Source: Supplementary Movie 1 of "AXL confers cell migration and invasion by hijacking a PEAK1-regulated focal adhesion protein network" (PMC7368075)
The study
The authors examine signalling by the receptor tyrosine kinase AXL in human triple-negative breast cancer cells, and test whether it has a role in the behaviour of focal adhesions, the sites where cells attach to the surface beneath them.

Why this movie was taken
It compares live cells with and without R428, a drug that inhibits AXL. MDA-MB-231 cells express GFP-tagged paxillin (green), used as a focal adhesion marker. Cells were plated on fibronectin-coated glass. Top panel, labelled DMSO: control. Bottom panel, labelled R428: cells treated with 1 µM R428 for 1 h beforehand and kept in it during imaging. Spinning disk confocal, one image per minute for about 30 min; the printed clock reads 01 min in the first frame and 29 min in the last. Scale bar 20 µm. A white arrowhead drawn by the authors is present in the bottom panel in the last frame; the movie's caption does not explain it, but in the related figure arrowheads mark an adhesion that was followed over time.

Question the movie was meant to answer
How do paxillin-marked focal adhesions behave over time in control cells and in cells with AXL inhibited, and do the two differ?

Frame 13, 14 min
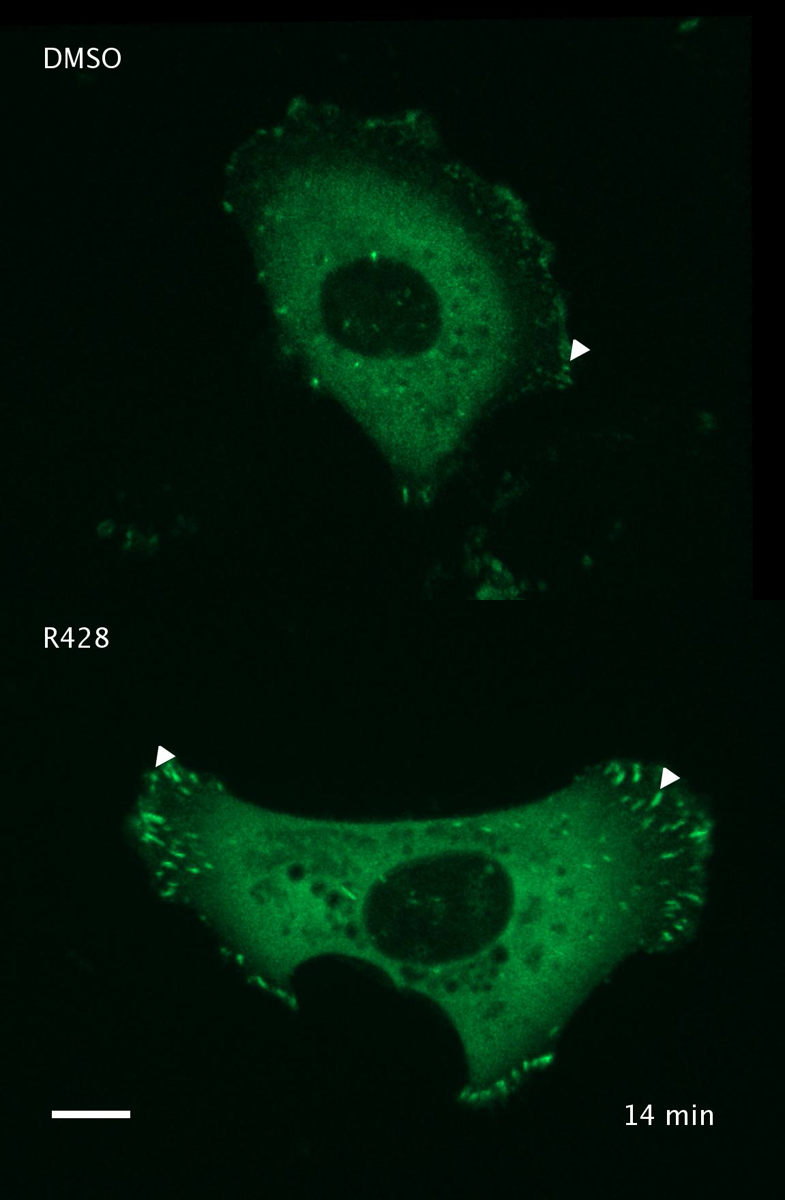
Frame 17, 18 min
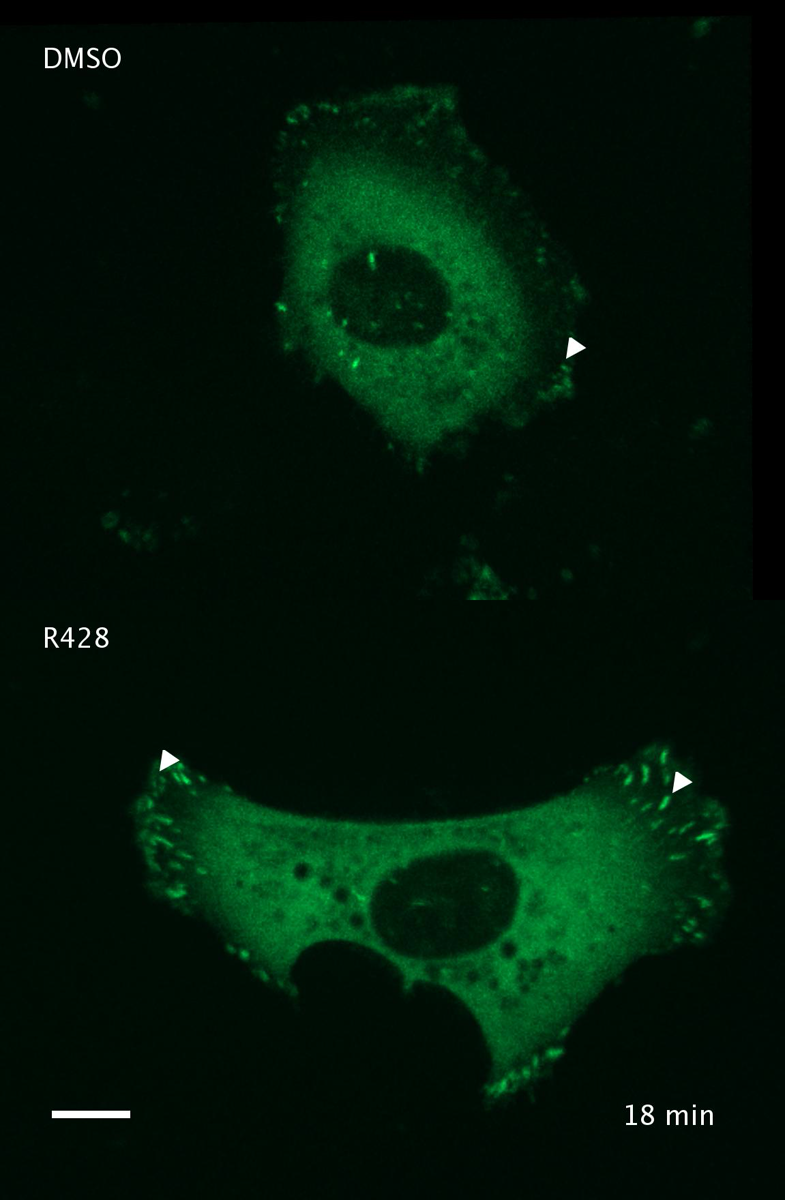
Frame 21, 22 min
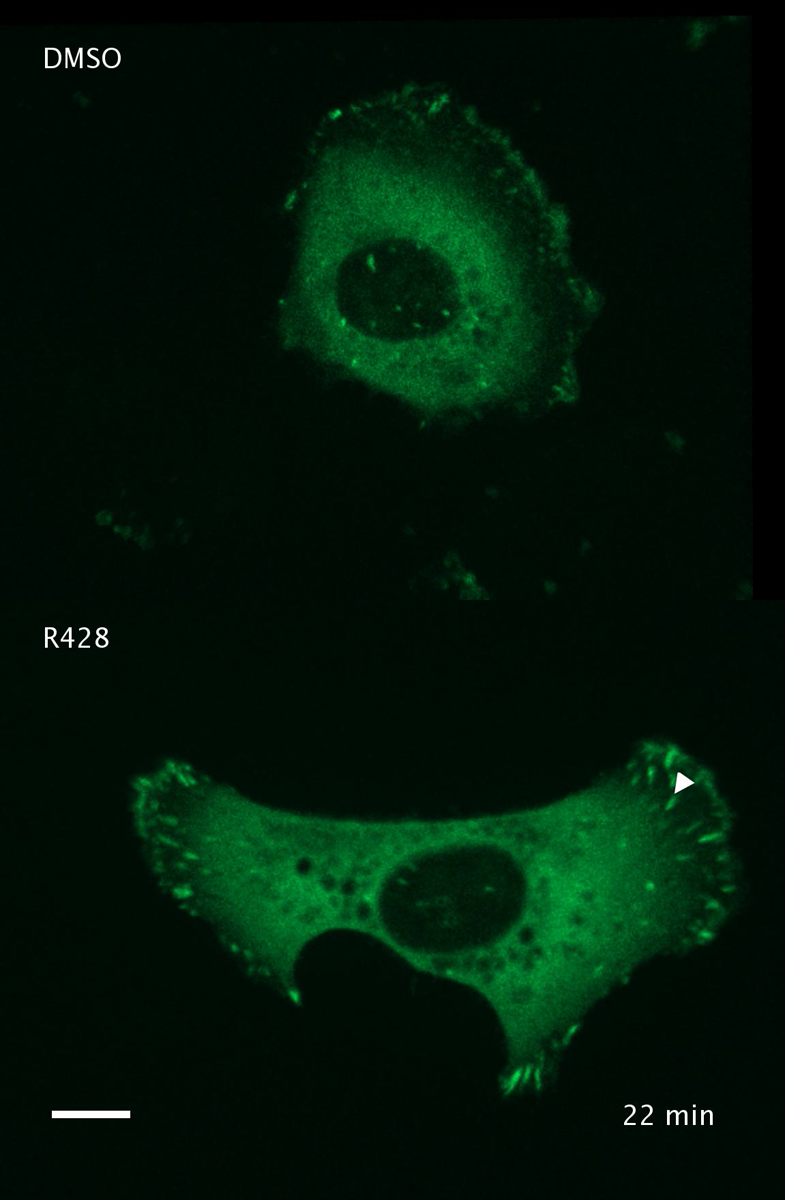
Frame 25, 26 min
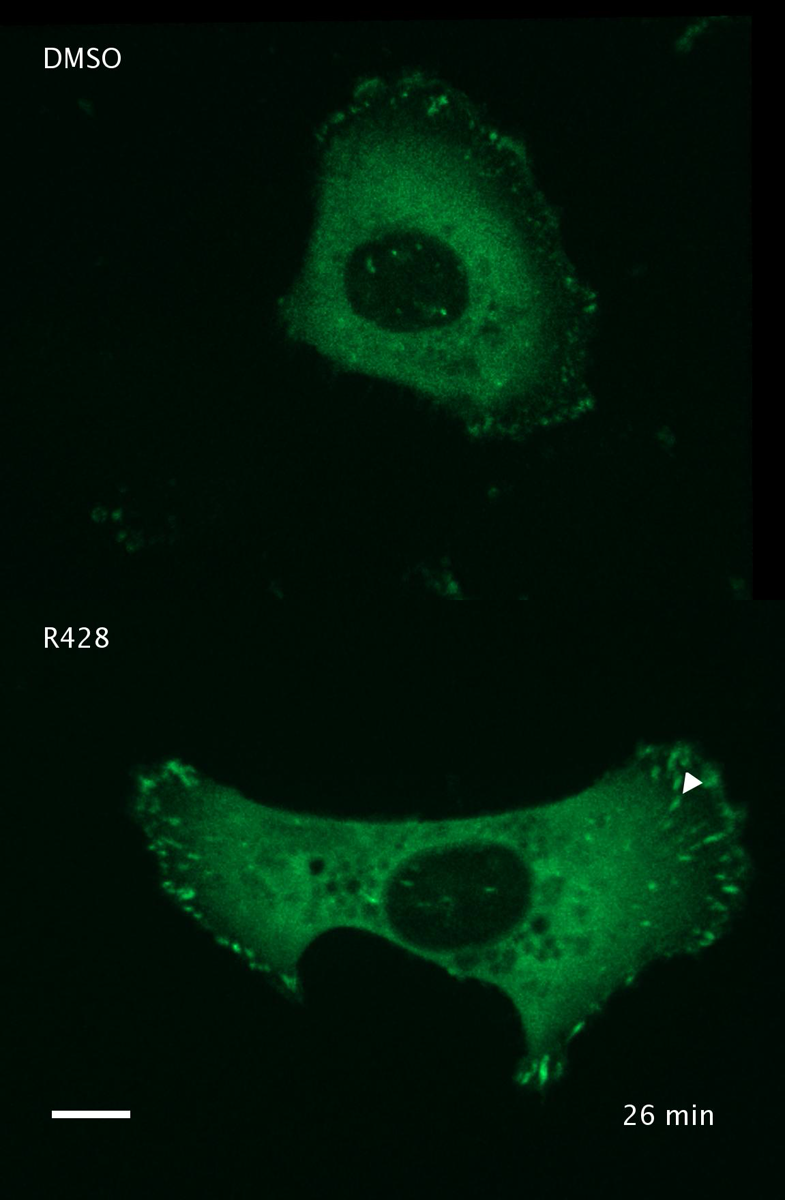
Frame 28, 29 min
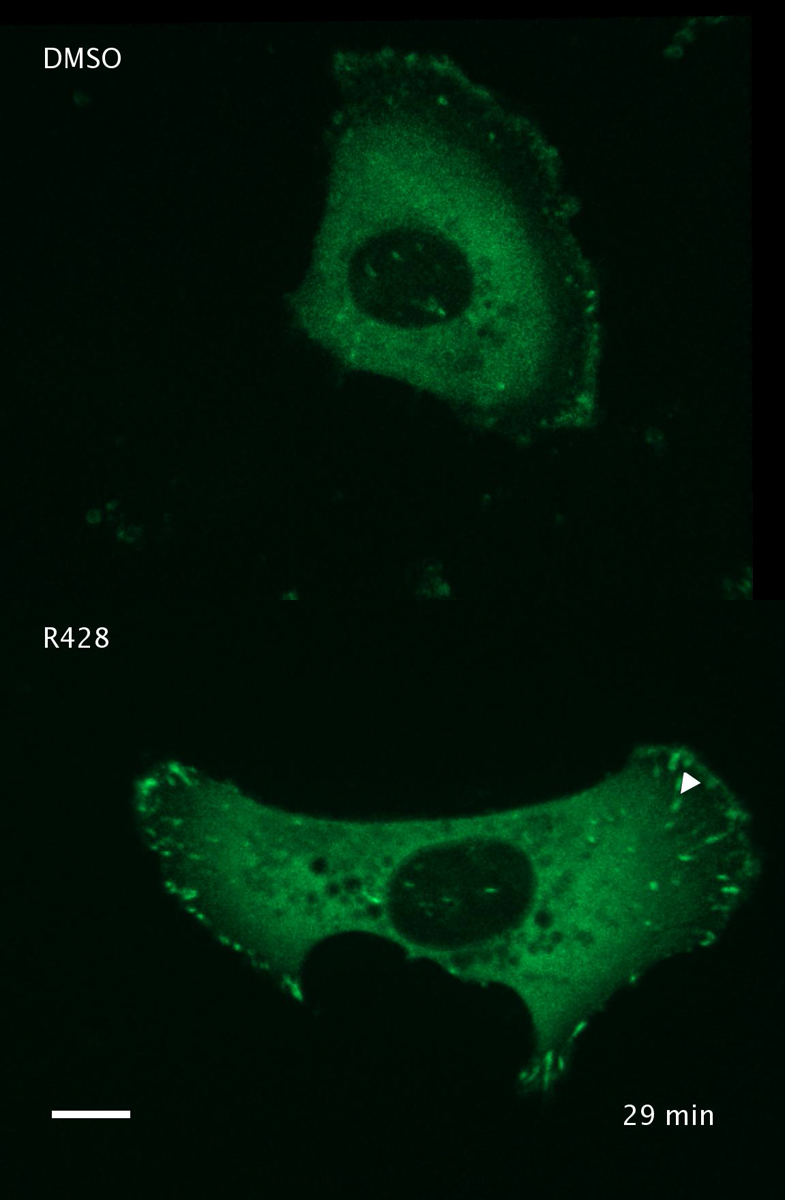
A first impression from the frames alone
A paxillin dot becomes a rod as the nucleus slides over it, then fades late. Seen: paxillin is present at this site from early on. It lengthens into a rod at about 14–18 min as the nucleus moves over it, stays nearly fixed while the nucleus advances, and dims after about 25 min. It outlasts nearly all edge dots. Established: central and fibrillar adhesions can be long-lived, and actin cables linked to the nucleus can end in adhesions. Inference: load or compression from the passing nucleus might reinforce a pre-existing adhesion. The rod could also simply become easier to see against the darker nuclear region, or with a lower focal plane.

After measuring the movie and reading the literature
Adhesion dot lengthens as nucleus passes over it
In one crawling cancer cell, one small paxillin attachment spot stretched into a rod as the edge of the nucleus crossed it and later faded; why is untested, and adhesions growing beneath nuclei are already described.

The cause cannot be tested with this movie: it has one channel and one focal plane. What can be tested is whether the change is real, and it is, for one rod in one cell.

A control MDA-MB-231 cell crawls forward and its nucleus travels about 18 µm. A paxillin spot ahead of it stays nearly round, 1.3-1.8 µm long, to frame 12. Over frames 13-17 it lengthens to about 3.7 µm and its background-corrected signal rises from about 2,750 to 7,400; by frame 22 it is fading. Peak height changes little, so the gain is mostly length.

The nucleus excludes cytoplasmic fluorescence and could merely uncover a hidden rod. But the strip into which the rod grew was already dark at frame 12 and held almost no signal, then filled in over five frames. Saturation is negligible. Some of the earlier brightness change may be focus: the nuclear interior darkens to frame 13 and another dot shares the early dip.

The spot is not fixed: it shifts about 6 µm rearward, with drift uncorrected. It had reached about 1.6 times its early brightness by frame 11, with the nuclear edge still 3.3 µm away; elongation coincides with the edge crossing.

Does arrival reinforce adhesions generally? The counts say no, or cannot tell. Of 13 sites seen before being covered, 10 were lost and three persisted or brightened; many were weak. Dots in an R428 cell and a serum-starved cell grew under or at the margin of nuclei without a fresh arrival. By one growth test, 10 of 36 under-nucleus tracks, 5 of 133 interior tracks elsewhere and 81 of 446 edge tracks qualified. Growth is therefore not special to the nucleus, and the groups are not matched for detection.

The source paper follows edge adhesions and pools lifetimes. The nearest paper opened, PMC7877910, shows stress fibres assembling mostly beneath moving nuclei, with nascent or pre-existing adhesions enlarging there. That process is my preferred explanation, at about 50%, by inference only. What is left as new is the timing of one elongation to one nuclear crossing. This is a real but ordinary case of a known kind; paxillin TIRF with actin, myosin and a nuclear marker, aligned over many dots, would settle it.

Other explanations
1. Nuclear load or compression reinforces the adhesion, about 15%. For: elongation coincides with crossing, 1 of 1 rod. Against: signal already 1.6x its f2-3 level at f11 with the edge 3.3 µm away, though focus could contribute; of 13 sites seen outside and later covered, 3 persisted or brightened and 10 fell near zero (many are weak and at least one faded well before arrival, a check, so weak evidence). R428 and serum-starved dots grew without fresh arrival.
2. Focus or visibility, about 15%. For: nuclear interior darkens 46->29 by f13; another cytoplasmic dot also dips at f5-7 and recovers; the last frames also show dimmer dots generally (0.82 at f26). Against: growth on already dark background; median dot brightness 0.93-1.18 over f2-24.
3. Ordinary maturation, sliding or fibrillar adhesion, coincident with the nucleus, about 20%. For: length, sliding, long life; comparable growth in 5 of 133 interior and 81 of 446 edge tracks. Against: 0 of 13 interior control tracks in this cell.

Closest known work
PMC7877910 (opened; eLife 2021, U2OS and MEF, TIRF): cortical stress fibres form mainly under the moving nucleus (about 80% of 101), with paxillin/vinculin adhesions that enlarge and align with myosin II pulses; adhesions may be new or pre-existing; stress fibres under the nucleus called largely LINC-independent. Same: paxillin adhesion growth under a moving nucleus on fibronectin. Differs: other cells; here one rod without actin. Left as new: timing of elongation to nuclear edge crossing, n = 1, not measured in the passages I read.
PMC4377574 (opened): melanoma invadopodia indent the nucleus and carry paxillin/vinculin rings; LINC knockdown enhances the adhesion domain. Differs: rings, gelatin, no elongating rod.
PMC5694213, PMC6639384, PMC13322966: abstract openings only; central adhesions, location-dependent paxillin dynamics, fibrillar adhesions acting on the nucleus.

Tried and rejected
Pure contrast unmasking rejected for the rod's lower half. Duplicates: none. Saturation negligible. My first claim that brightening began at f8 is narrowed: f8-10 only recovers an earlier dip. Annulus photometry is biased at the nuclear edge, so only sites >9 px either side were compared; the rod used flanks. Nuclear masks failed in some panels at first and bend round bright spots after correction. Debris could not give drift. The 10/36 versus 5/133 comparison is not matched, tracks are not independent, and edge tracks include drawn arrowheads. A check stopped with an error after its picture; rerun in a check. TIRF, actin at this site, z-stacks and nucleus uncoupling could not be run.

